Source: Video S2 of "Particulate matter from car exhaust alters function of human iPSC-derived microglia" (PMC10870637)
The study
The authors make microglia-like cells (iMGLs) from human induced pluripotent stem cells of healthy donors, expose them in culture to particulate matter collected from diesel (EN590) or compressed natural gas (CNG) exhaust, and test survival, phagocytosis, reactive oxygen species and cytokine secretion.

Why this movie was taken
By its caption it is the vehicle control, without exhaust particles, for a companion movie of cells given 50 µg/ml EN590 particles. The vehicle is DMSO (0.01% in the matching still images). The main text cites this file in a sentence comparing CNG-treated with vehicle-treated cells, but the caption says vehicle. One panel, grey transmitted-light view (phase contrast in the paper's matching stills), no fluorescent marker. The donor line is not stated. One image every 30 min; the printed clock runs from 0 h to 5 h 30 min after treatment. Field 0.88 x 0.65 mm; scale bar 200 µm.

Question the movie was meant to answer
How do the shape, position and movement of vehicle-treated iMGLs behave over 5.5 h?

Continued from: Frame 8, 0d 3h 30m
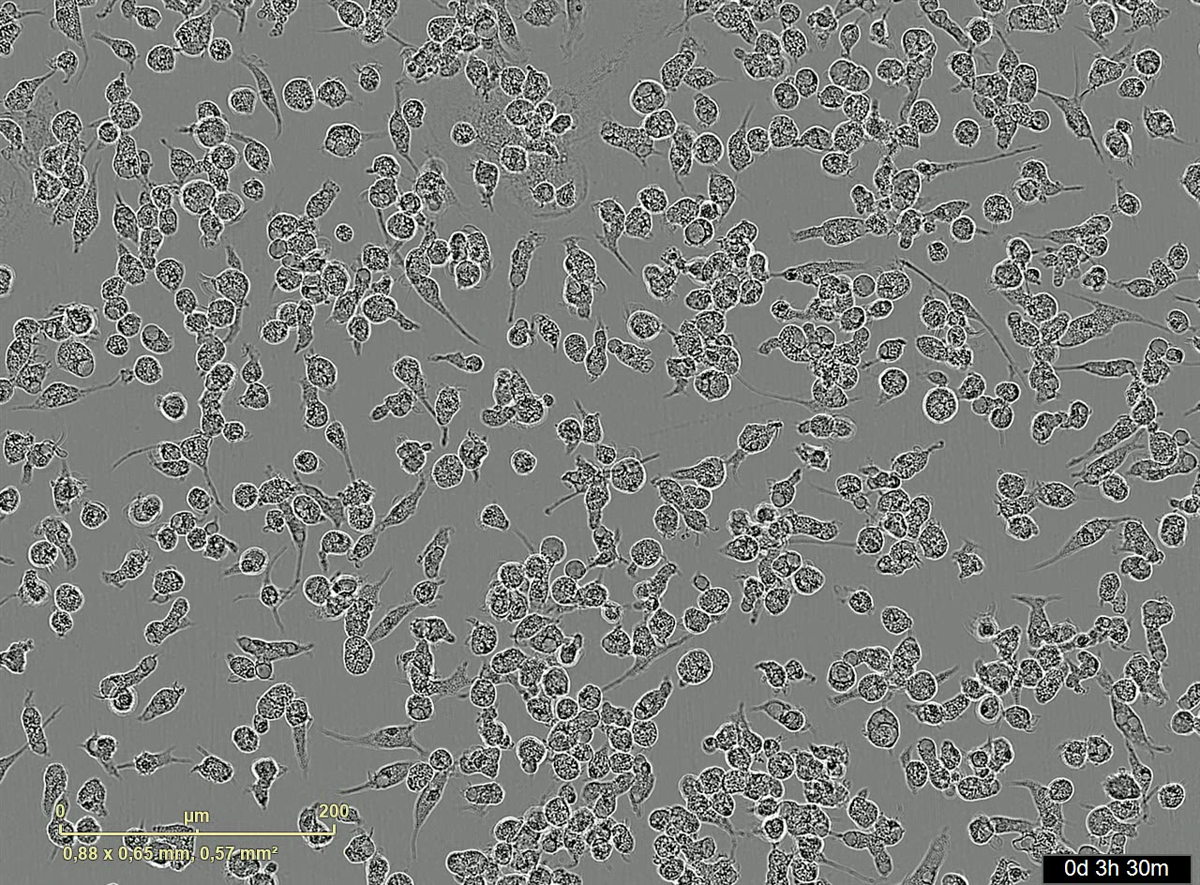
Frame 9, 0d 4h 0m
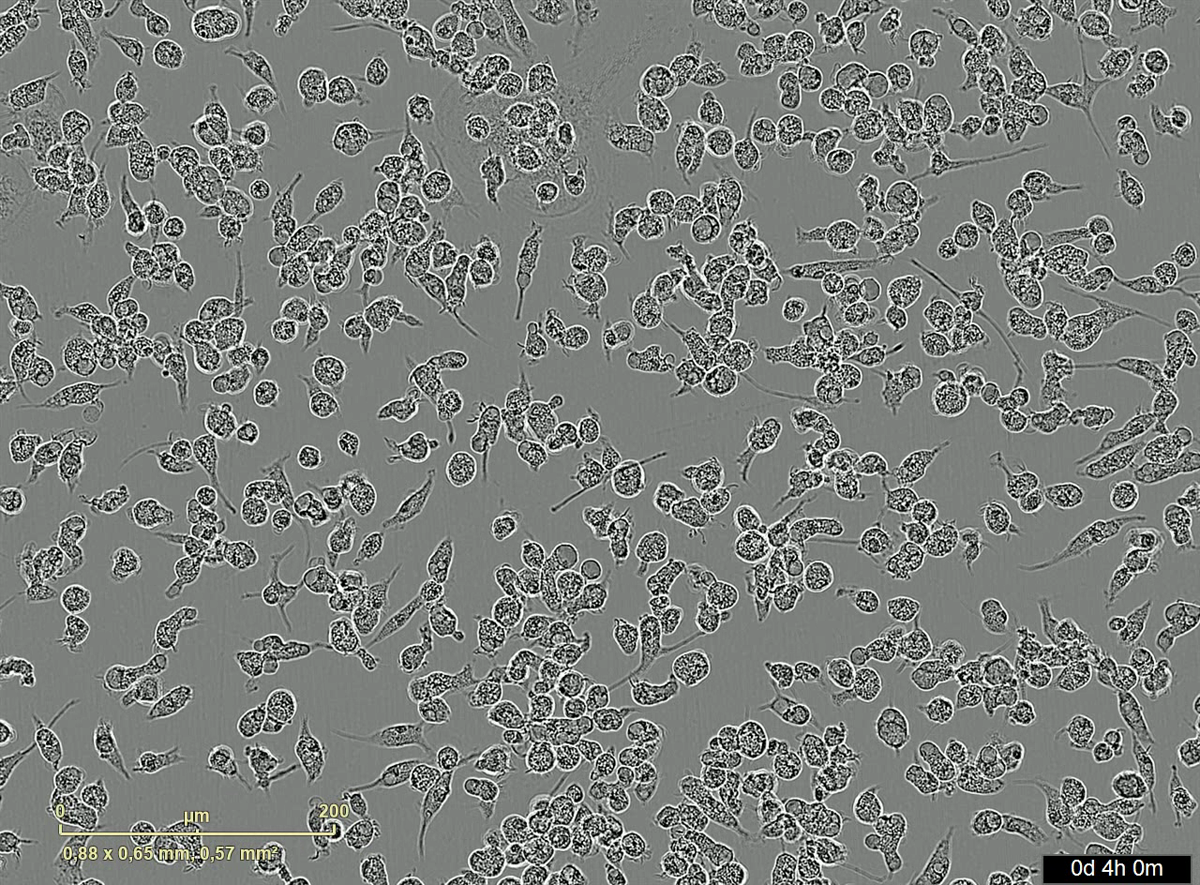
The microglia-like cells are still remodelling around lasting attachments, and several gains are proving temporary. Left of centre, a teardrop-shaped cell about 50 µm long now appears as a compact body at nearly the same place, its tail gone. That fits release of the tip and contraction, unless another cell replaced it. Near the lower right, the flared front seen at 3 h 30 min has narrowed, so that spreading was probably not held by stable adhesions.

Extension offsets these losses. The spindle above that cluster has lengthened by roughly 13 µm, mostly at its left tip, against the small stage offset. Just left of centre, a cell now has a slender tail of about 25 µm near where a compact cell sat beside a large round one, suggesting a crawling cell with a trailing attachment.

The star-shaped cluster has separated from its lower cells, yet its two outer tips remain nearly fixed. The smooth domes persist, and widespread blebbing or loss is still absent.

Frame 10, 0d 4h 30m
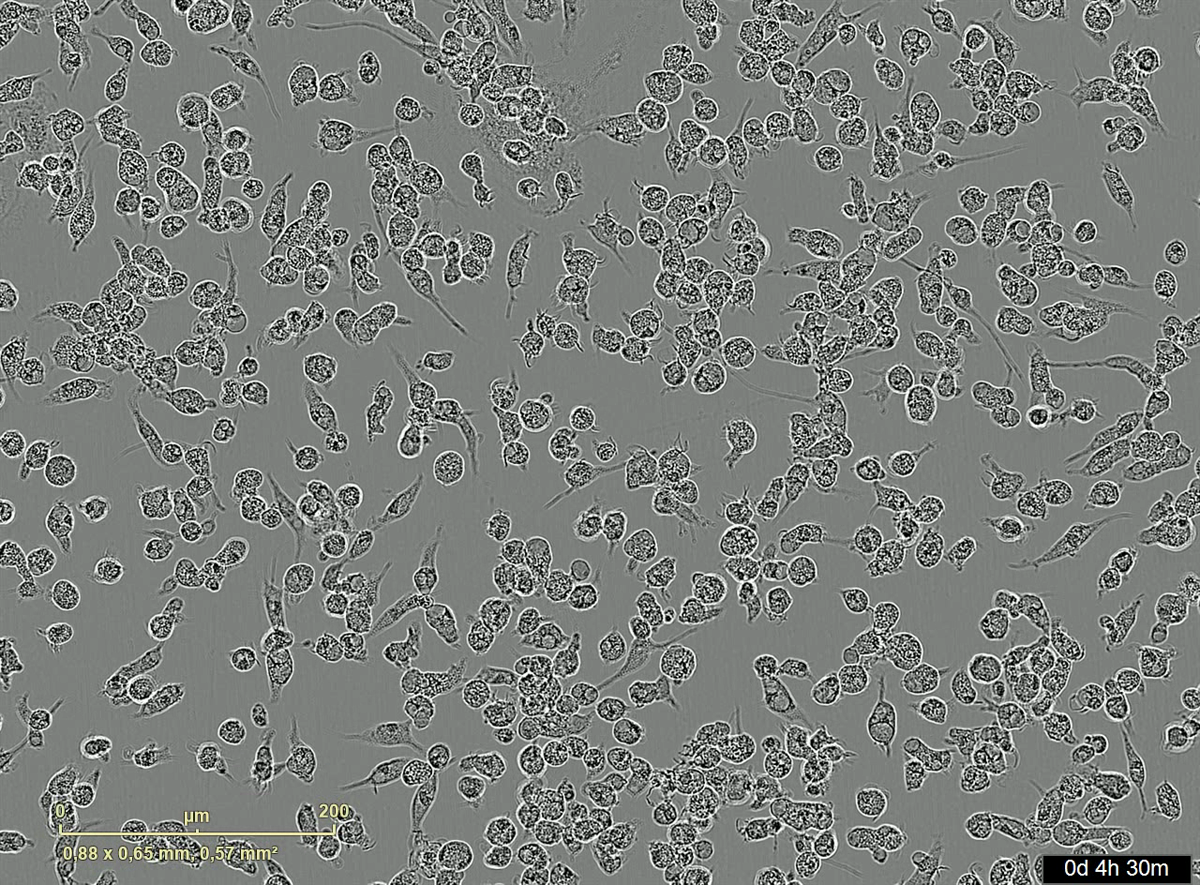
The microglia-like cells go on polarising and retracting locally, with no overall move toward spread or rounded forms. Right of the lower centre, an oval cell with large rounded compartments has become bipolar, with a process of about 25 µm at one end and a short tail at the other. The compartments are still there, so their contents do not prevent protrusion. To its left, a cell partly hidden by a small round one now lies flat and elongated, with an oval body inside. That body could be its nucleus, a vacuole, or the former neighbour, so engulfment is not established.

In the opposite direction, the multipolar cell near the upper right has lost or redirected its roughly 45 µm process.

Below centre, a flat cell keeps its slender arm although the cells at its tip have moved off, suggesting that the arm holds to the substrate rather than to those neighbours. In the star-shaped cluster, the cell at the right end has drawn into a rounder body while the tip of its process stays where it was, as expected if contraction pulls the body in and the tip adhesion holds. Widespread blebbing remains absent.

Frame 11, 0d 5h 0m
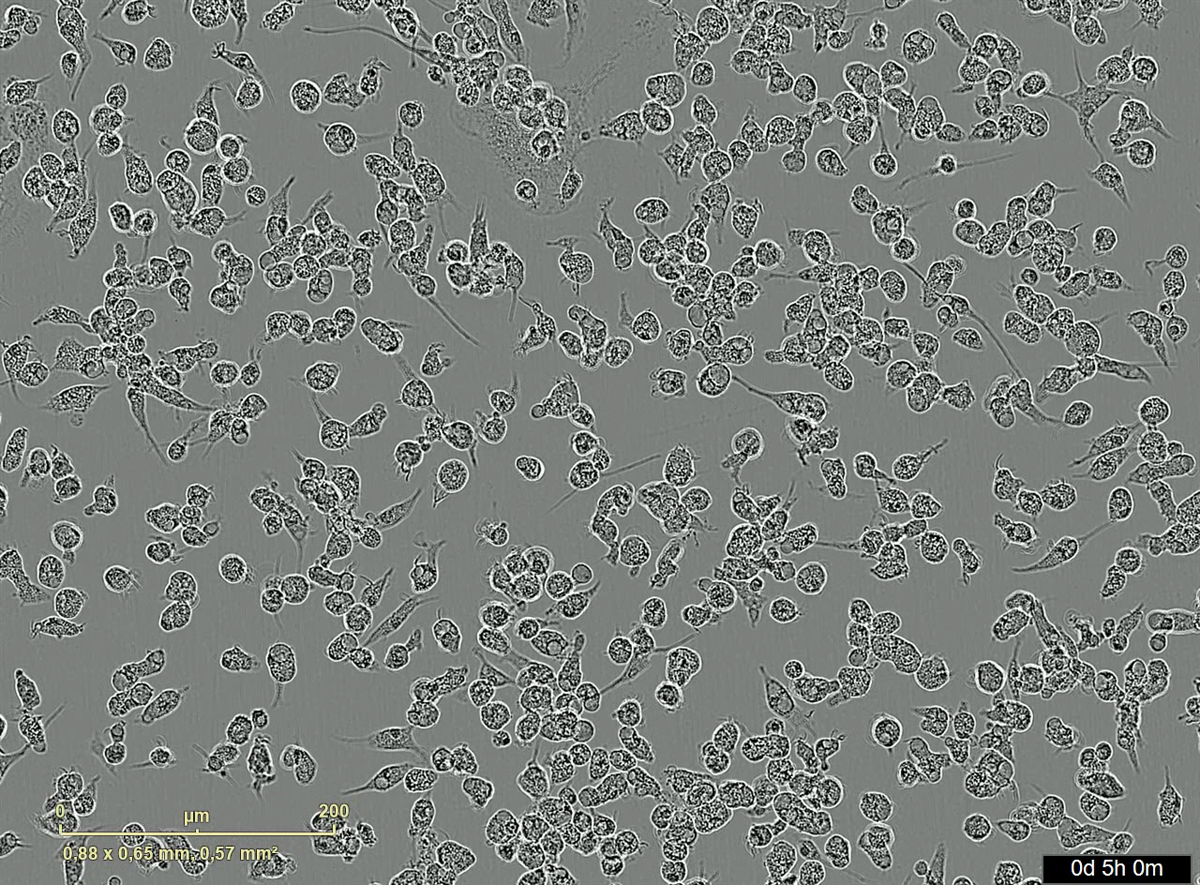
The microglia-like cells keep taking up and abandoning polarised shapes around a few durable attachments. Right of the lower centre, the cell that had just become bipolar now appears round with both processes gone, so that polarity lasted about half an hour or less, unless another cell replaced it. The opposite happens near the upper right, where the cell that had lost or redirected its arm is now broadly star-shaped with several tapering processes, consistent with renewed protrusion and adhesion.

Just below centre, neighbours have moved off a straight process about 45 µm long, which stays in place beside a now-round body. It must be held by the substrate rather than by those cells. The flat spindle further below also keeps both tips.

The flat cell with an internal oval body is now largely uncovered and still contains it, making an overlying neighbour less likely than a nucleus or vacuole. A few cells look refractile or ragged, but widespread blebbing remains absent.

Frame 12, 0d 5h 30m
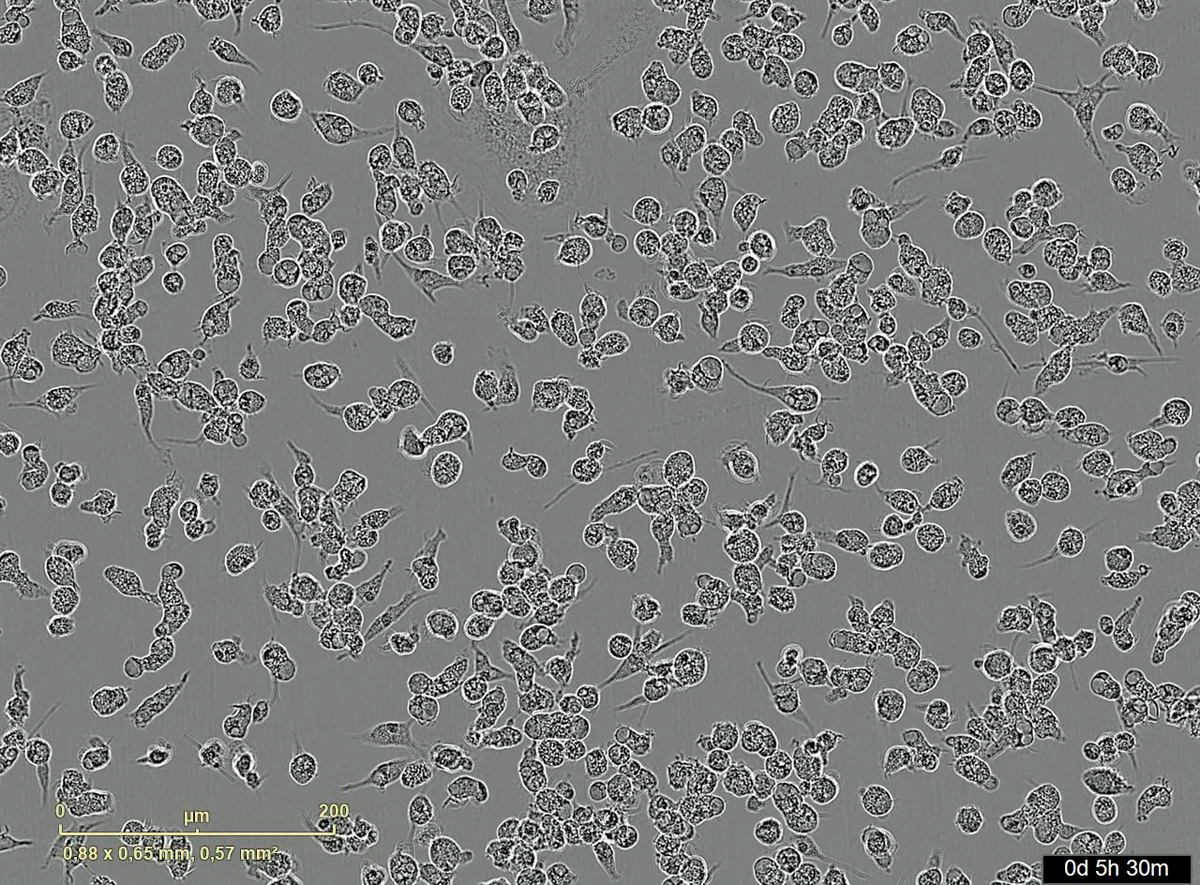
The microglia-like cells end the recording still active, pulling their bodies along anchored processes while others contract or spread. In what was the star-shaped cluster, one cell's body has moved about 13 µm along its persistent left process, now shorter and broader, as expected if adhesion toward the tip lets myosin contraction draw the body forward. The flat cell with the internal oval body now looks rounder between two almost stationary tips, probably by contraction, though a compact neighbour may have settled over it. In the left-centre, a roughly 55 µm tail is gone where a flat, triangular cell now lies, suggesting retraction with renewed spreading.

The straight process below centre and the flat spindle beneath it persist. Over 5.5 h, vehicle-treated cells thus show local motility and reversible shape changes without widespread blebbing or collapse of the population. The mix is not perfectly constant. The area occupied by cells, near 60% until 4 h, has eased to about 55%, and smooth rounded lobes look commoner than at the start. Tighter packing, overlap, cells leaving or slightly weaker image contrast could explain the first. Half-hourly images miss faster dynamics, and without an untreated well this movie cannot isolate any DMSO effect.

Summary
These iPSC-derived microglia-like cells balance contraction and weak attachment, which keep many compact, against protrusion and adhesion, which spread and polarise others. They began at 0 h as a dense mixture of round spiky cells, spindle and branched cells, and a few very flat cells. From 0 h 29 min, compact cells exchanged neighbours while better-attached cells held their place, and this reshuffling continued at a similar pace to the end. One tip advanced about 25 µm in half an hour (1 h 30 min), a teardrop-shaped cell lost its tail by 4 h, and polarity gained at 4 h 30 min was gone by 5 h. A sphere seen at 2 h probably re-spread by 3 h, so rounding need not mean death. By 5 h 30 min, one body had moved about 13 µm along its persistent process, as expected if contraction pulls against adhesion. Actin and myosin probably drive these changes, but neither was imaged. The overall mixture of shapes stayed broadly similar, with slightly fewer compact round cells, more smooth rounded lobes by eye, and a fall in the area occupied by cells from about 59% at 4 h to 55% at 5 h 30 min.

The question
Vehicle-treated cells stay mostly compact, with a persistent spindle-shaped and branched minority. They shuffle locally and change shape reversibly, without widespread blebbing or a population-wide switch to rounded or spread forms. The movie answers fairly clearly for overall shape (0 h against 5 h 30 min) and partly for position and movement. Frames at 1 h 30 min, 3 h and 4 h show regrouping around anchored processes, once the shared stage offset (nearly 40 µm between 0 h 29 min and 1 h, smaller later) is discounted. Rearrangement is no greater in the first half hour than later, and the round cells that can be matched share no clear drift, so medium disturbed at dosing is not the main cause. Crowding and 30 min gaps still prevent secure tracking of most compact cells, so speed, directionality and the share of passive movement remain unresolved. The late fall in occupied area could be tighter packing, overlap, departure of cells or weaker contrast. The movie alone shows neither a DMSO effect nor a particle effect.

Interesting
1. A thin straight process near the centre apparently persists from 0 h to 5 h 30 min while round cells beside it change. It could be a stably adherent process or a retraction fibre left by a cell. Persistence is fairly certain, identity is not. Membrane labelling with actin, tubulin and paxillin imaging every minute would help.

2. Smooth domes about 15 µm across stand out on the central clump from 2 h. The smaller one is visible in every frame to 5 h 30 min, and the neck that joined it to a cell is no longer seen from 3 h 30 min. That favours a vacuole, a stalled bleb or a shed cell fragment over dynamic blebs, with moderate confidence. Membrane dye, dextran uptake, a lysosomal dye and annexin V could separate these.

3. The extremely flat, granular cell near the top persists beneath or among compact cells, and its outline has changed by 5 h 30 min. It could be a strongly spread microglia-like cell or another cell type from differentiation. Its presence is clear, its identity unknown. IBA1, P2RY12 and stromal-marker staining after imaging would test this.

